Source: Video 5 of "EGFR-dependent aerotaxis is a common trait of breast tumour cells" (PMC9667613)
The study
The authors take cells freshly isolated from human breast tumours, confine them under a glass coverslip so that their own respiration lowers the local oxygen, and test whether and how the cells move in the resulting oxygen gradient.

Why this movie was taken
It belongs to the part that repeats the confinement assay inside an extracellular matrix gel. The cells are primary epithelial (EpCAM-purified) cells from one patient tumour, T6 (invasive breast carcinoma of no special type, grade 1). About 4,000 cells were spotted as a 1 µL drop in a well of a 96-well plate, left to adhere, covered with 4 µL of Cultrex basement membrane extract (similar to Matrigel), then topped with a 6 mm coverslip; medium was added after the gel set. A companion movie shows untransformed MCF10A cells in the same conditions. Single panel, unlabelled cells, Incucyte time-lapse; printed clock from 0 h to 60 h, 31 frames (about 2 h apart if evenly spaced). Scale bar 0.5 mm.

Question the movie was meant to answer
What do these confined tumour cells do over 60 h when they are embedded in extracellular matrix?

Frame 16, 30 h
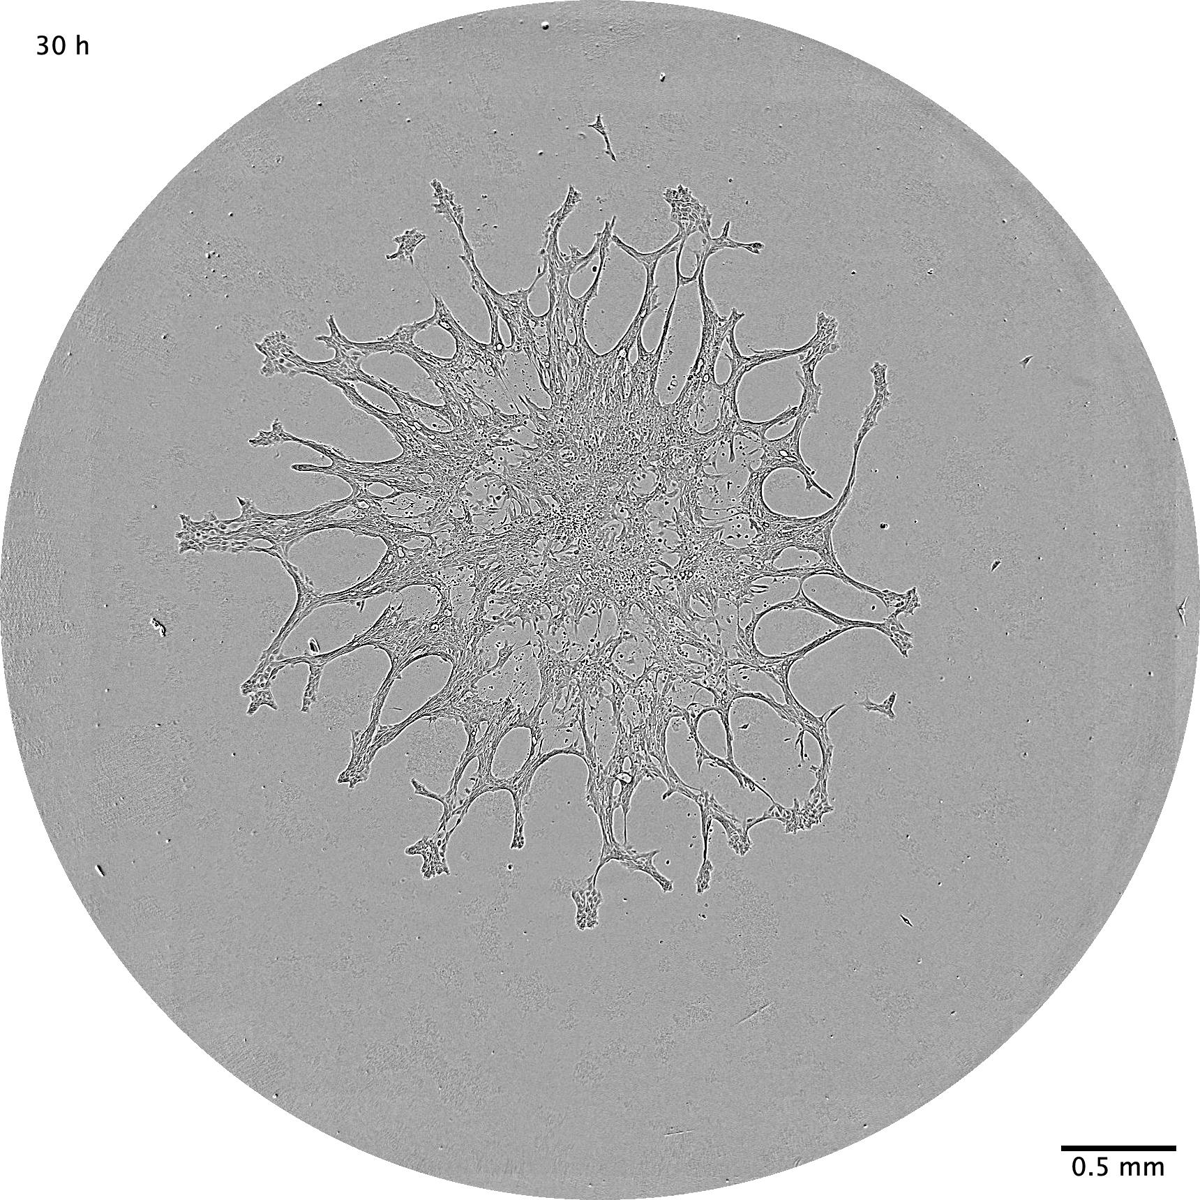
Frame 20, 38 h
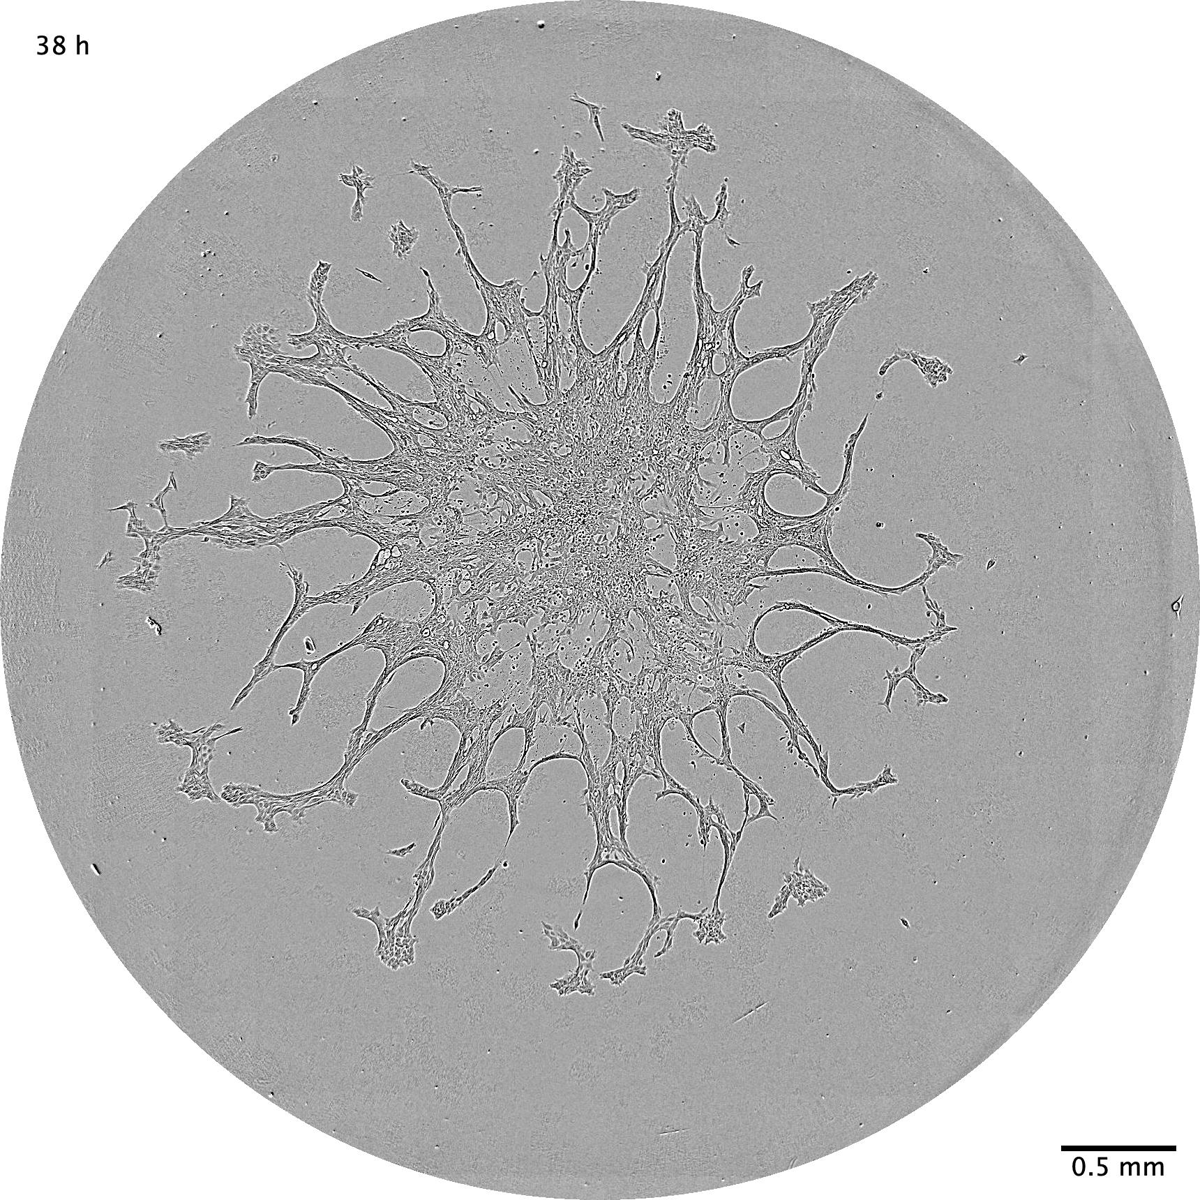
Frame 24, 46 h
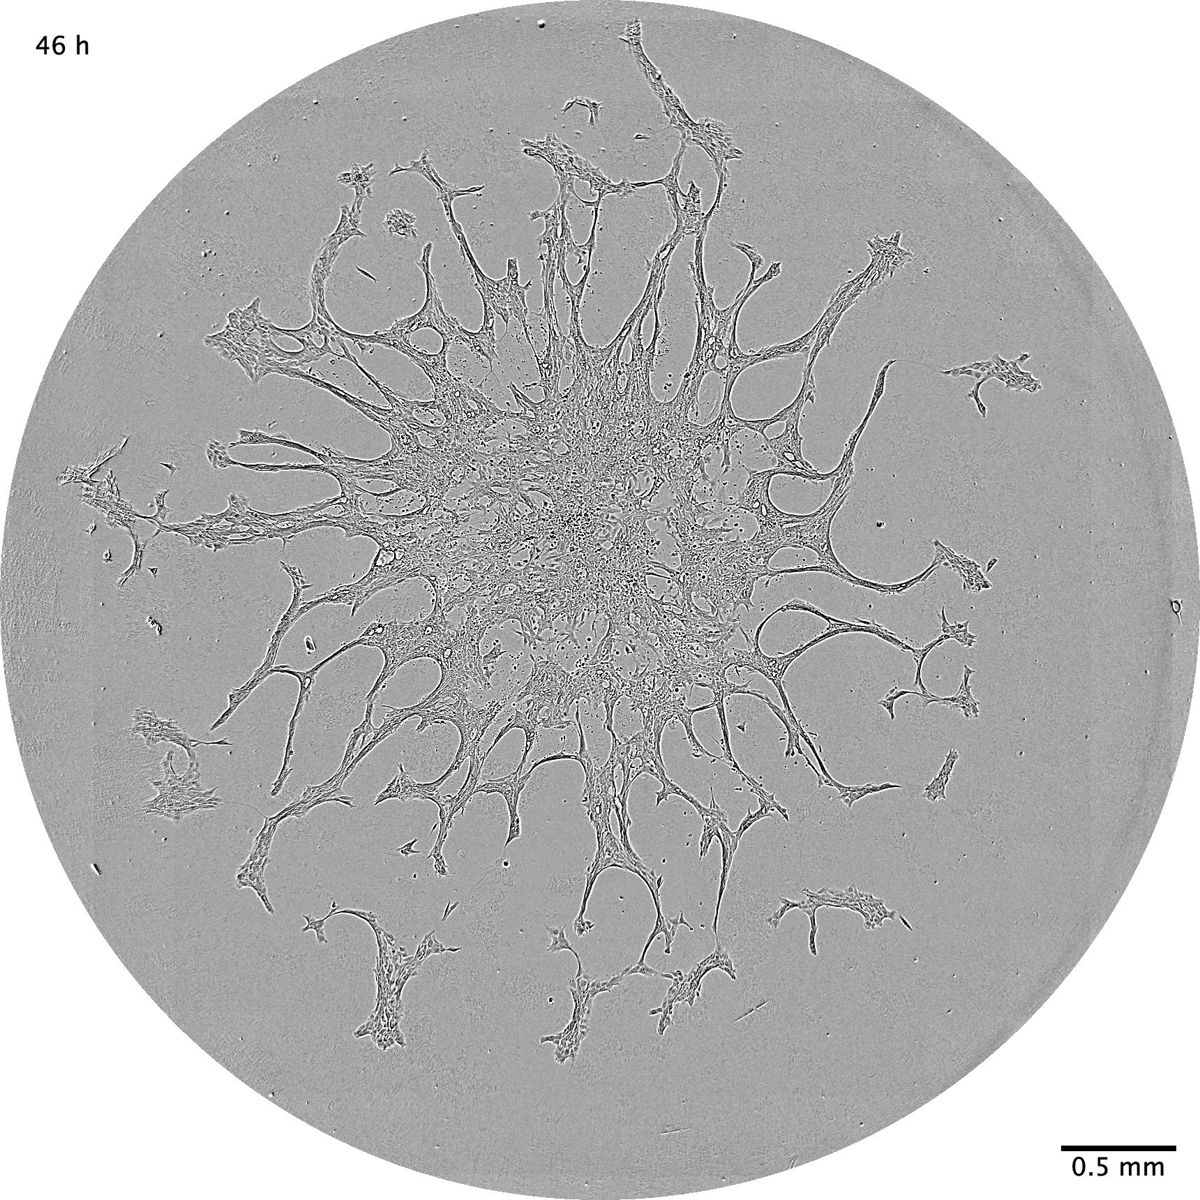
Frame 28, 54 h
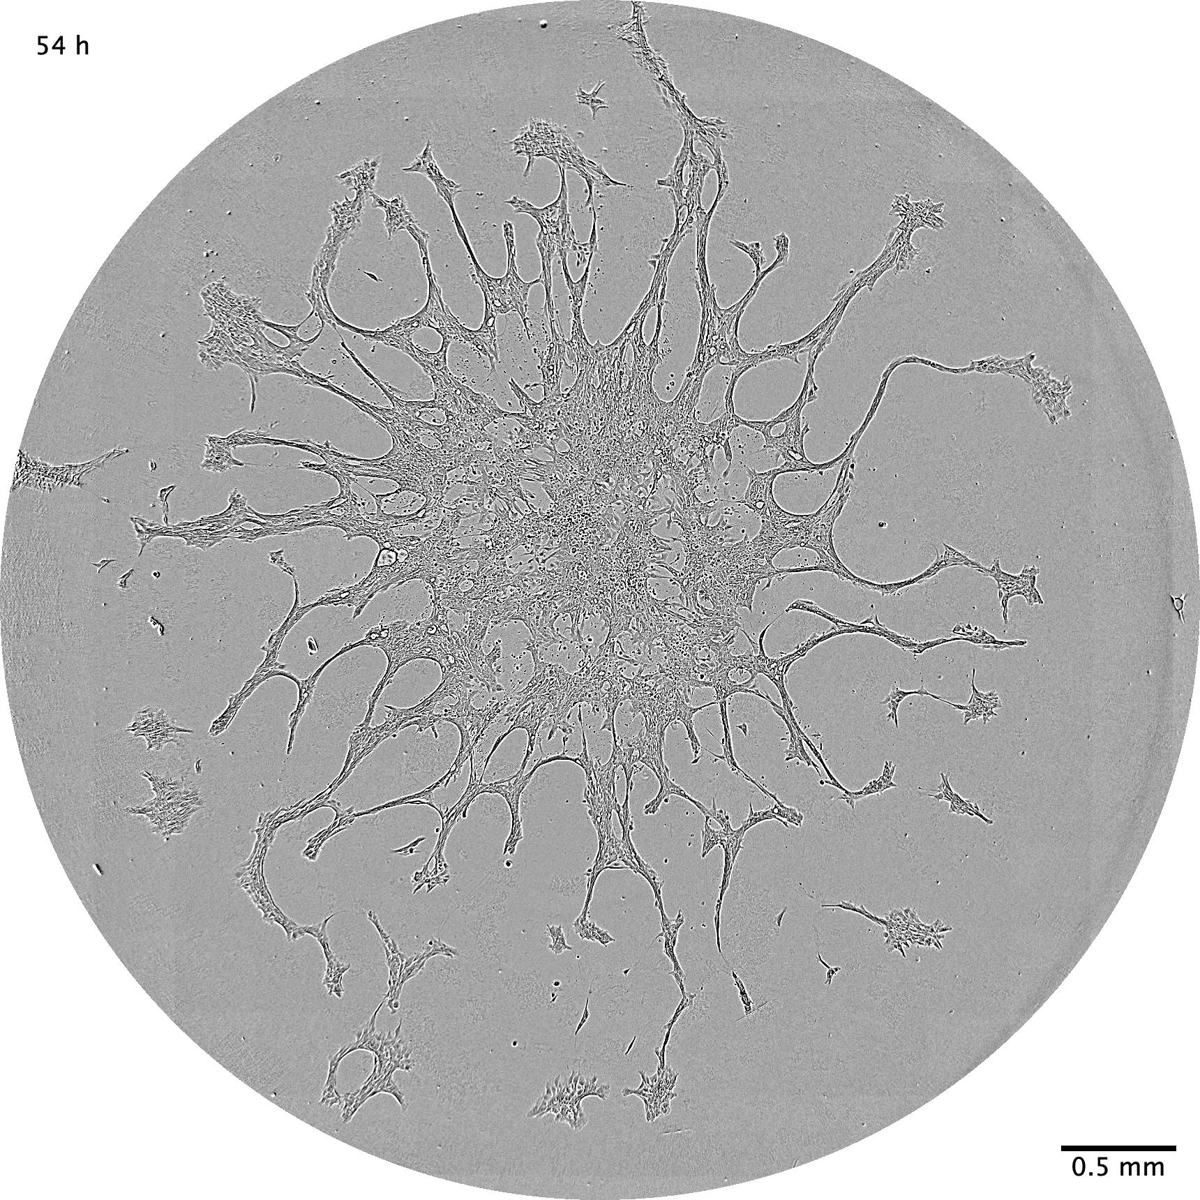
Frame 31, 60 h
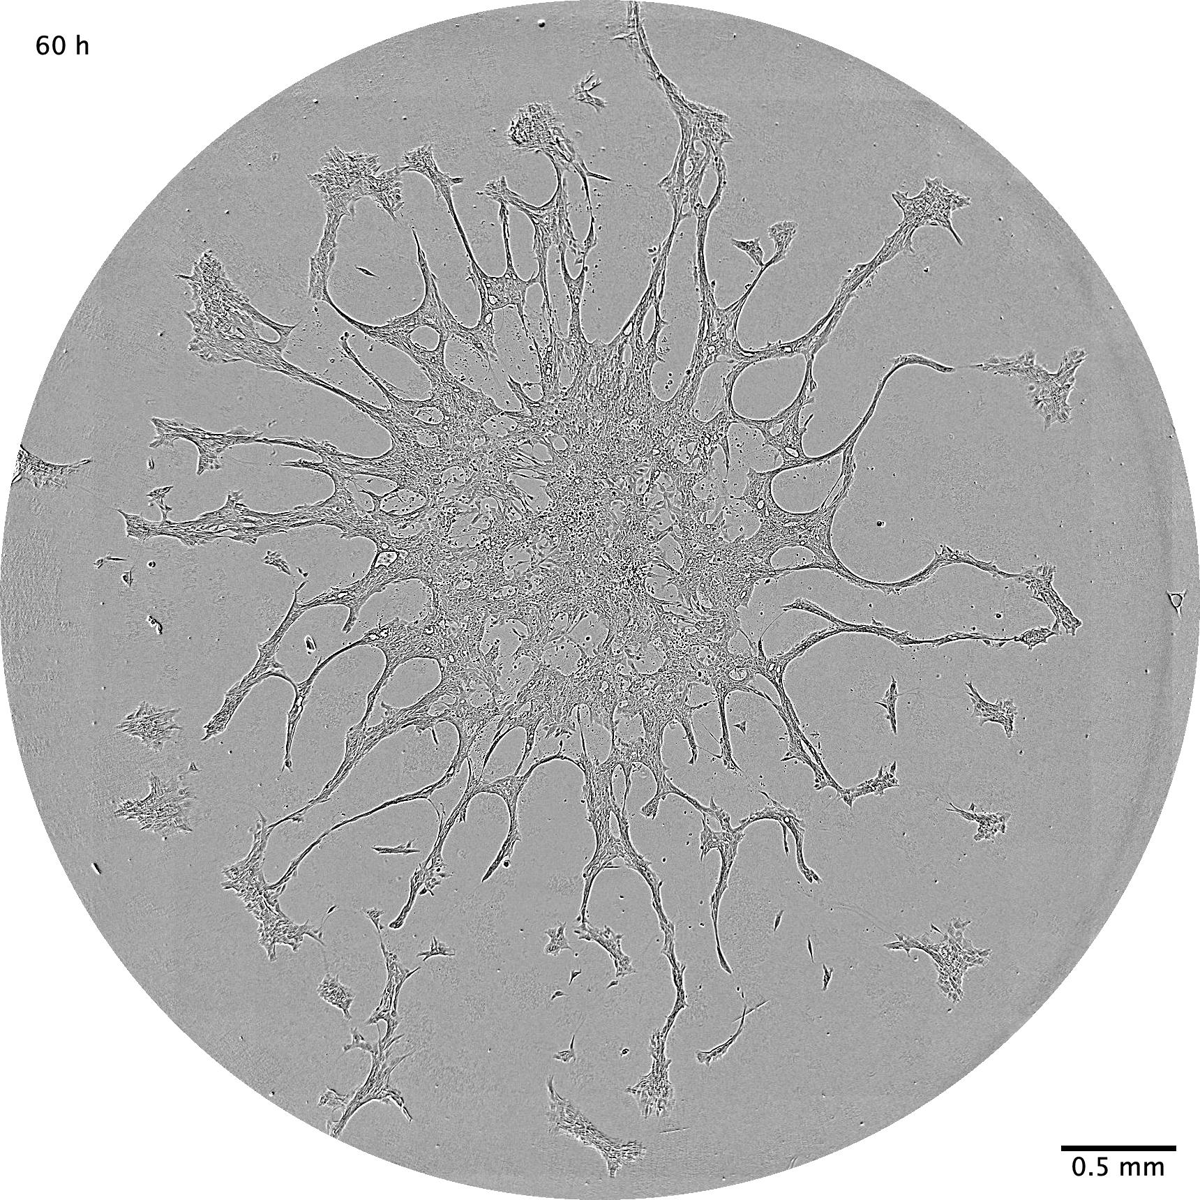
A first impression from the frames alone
The abandoned stalk regrows, turns sharply, and seems to retrace the route of the group it lost. The group separates from this arm by about 34-36 h and then moves mostly sideways to the right. The stump grows to near the place where the group had separated, then bends strongly to the right at about 46-50 h and runs along the corridor the group had used, linking to it by 52 h and losing it again by 60 h. A sharp turn where the group itself had turned suggests a followed track (remodelled or degraded matrix, deposited matrix, or thin retraction fibres) rather than a purely radial cue such as oxygen. A secreted attractant from the group is an alternative.

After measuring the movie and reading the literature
Broken-off tumour arm regrows along its lost group's path
When a group of breast tumour cells broke away from an invading arm in gel and veered sideways, the arm left behind grew back around the same bend and rejoined it, but most other abandoned arms did not fully do this, and the cause was not tested.

Cause first: nothing here tests it. No matrix or membrane label, no oxygen map and no removal of the lost group is available, and frames are 2 h apart. And the event is not the rule: of six group losses I scored by eye in Video 5, one arm fully retraced and rejoined, two did so partly and three did not. One scored event in Video 6 retraced, giving 2 of 7.

The event itself is real. In the upper right, a clump drew away from its arm, leaving a gap without cell bodies at 40 h, and veered right. The stalk grew to the same place and turned the same way, beginning by 42 h, earlier than the reader thought. By 44 h and again by 50 h its front pinched off and joined the group, leaving the tip back at the bend. A continuous arm from 52 to 58 h had broken again at 60 h.

The stalk lies on average 1.3-2.8 px (6-12 um) from a faint thread across the gap, against 7.5-11 px for a straight line to the group's 40 h rear and 11-15 px for a radial line. The group's body at 38 h agrees. A different trace of the thread gives 7-14 um. The thread is secure at 46 h and doubtful at 40 h, where tests ranged from failed to p = 0.02.

Two results limit the trail reading. At 42 h, simply growing straight on fits as well as the thread. From the bend, the thread almost equals a straight line to the group. So persistence followed by attraction could give the same path, though stopping repeatedly at the same bend and running over a visible thread favour a physical guide (inference). A withdrawn spur left a mark for 10 h, so ground stays altered, but no cell re-entered it; and one stalk left its thread and met its group another way.

In Video 6 an arm breaks, a faint thread crosses a gap of about 0.3 mm, and the stalk regrows within a mean 1.9 px of the old arm before another group merges. MCF10A in gel and T5 without gel make no such arms and cannot test it.

The paper already says leaders open tracks for followers; Fig. 6E skips the break. Trail-following is known, nearest in breast cancer cells using hyaluronan and vesicle trails. What is left is a measured case of a severed multicellular arm refilling a bent route. Fast imaging with membrane and matrix labels would separate tether, trail and attraction.

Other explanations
1. Uninterrupted thin cell tether (a subtype of the best reading, about 35% of it or more). For: thread at 34, 40, 46, 50, 60 h. Against: not resolved along its full length at 42 h. Not decidable at 2 h and 4.4 um/px. The reader's refuter, a bridge present throughout, is thus partly met; but cells moved along it in batches rather than it only thickening.

2. Persistence up to the bend, then attraction to the group (soluble or by contact). About 30%. For: tangent fits the 42 h leg; second leg equals the line to the group's rear; upper-left stalk swings off its thread to its group. Against: does not by itself explain a stop at the same bend in 44, 46 and 50 h, nor the stalk running over the visible thread. Attraction alone from 40 h fits worse (7.5-21 px).

3. Oxygen gradient alone. About 7% for the turn. Tip ends about 56 deg off radial. Oxygen was not mapped in this movie, so locally bent gradients remain possible.

4. Drift, stitching or tracing artefact. About 3%. Debris registration removes the jitter and the bend is visible in many frames. Tracing error does affect the micrometre offsets.

The authors' version, matrix opened by leaders, is a subtype of the best reading. For: residual spur mark. Against: no matrix label, mark not reused.

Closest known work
Nearest opened: PMC9091308 (passages): MCF10CA breast cancer cells leave hyaluronan-coated, vesicle-rich trails that follower cells use, dependent on hyaluronan, similar in 3D. Same: breast cancer cells, trail, followers. Differs: single cells tracked, trail labelled and perturbed. Left as new: a severed multicellular arm in basement membrane gel refilling its lost group's bent route in batches and rejoining, in 2 of 7 events.
PMC7190671 (opened, passages): HT1080 exosome trails and retraction fibres, leader-follower pathfinding in 2D and 3D; also raises protease tunnels.
PMC8257581 (opened, passages): MDCK fibronectin/laminin footprints determine later paths; single cells on patterns.
PMC9667613 (source, opened): asserts leaders open tracks; no broken-arm case, no measurement of it.
PMC6208388 and PMC10198726: search abstracts only (radial aerotaxis; neural crest fibronectin scaffold).

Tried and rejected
Phase-correlation drift estimates inconsistent because of moving cells; replaced by debris matching. Least-cost trace of the 40 h thread cut across the bend (z 0.7, p 0.975; offsets to the stalk 20-37 um); replaced by a hand-drawn spline (p 0.06) and a corridor trace (p 0.02). Scale bar detection in Video 6 failed; pixels used. Radial and 40 h chord routes fit worse; the tangent fits the first leg. General retracing by all arms rejected: 1 full, 2 partial, 3 none of 6 in Video 5. Not run: a chord-against-route test in Video 6, a blinded count, and scoring of other groups in Video 6.

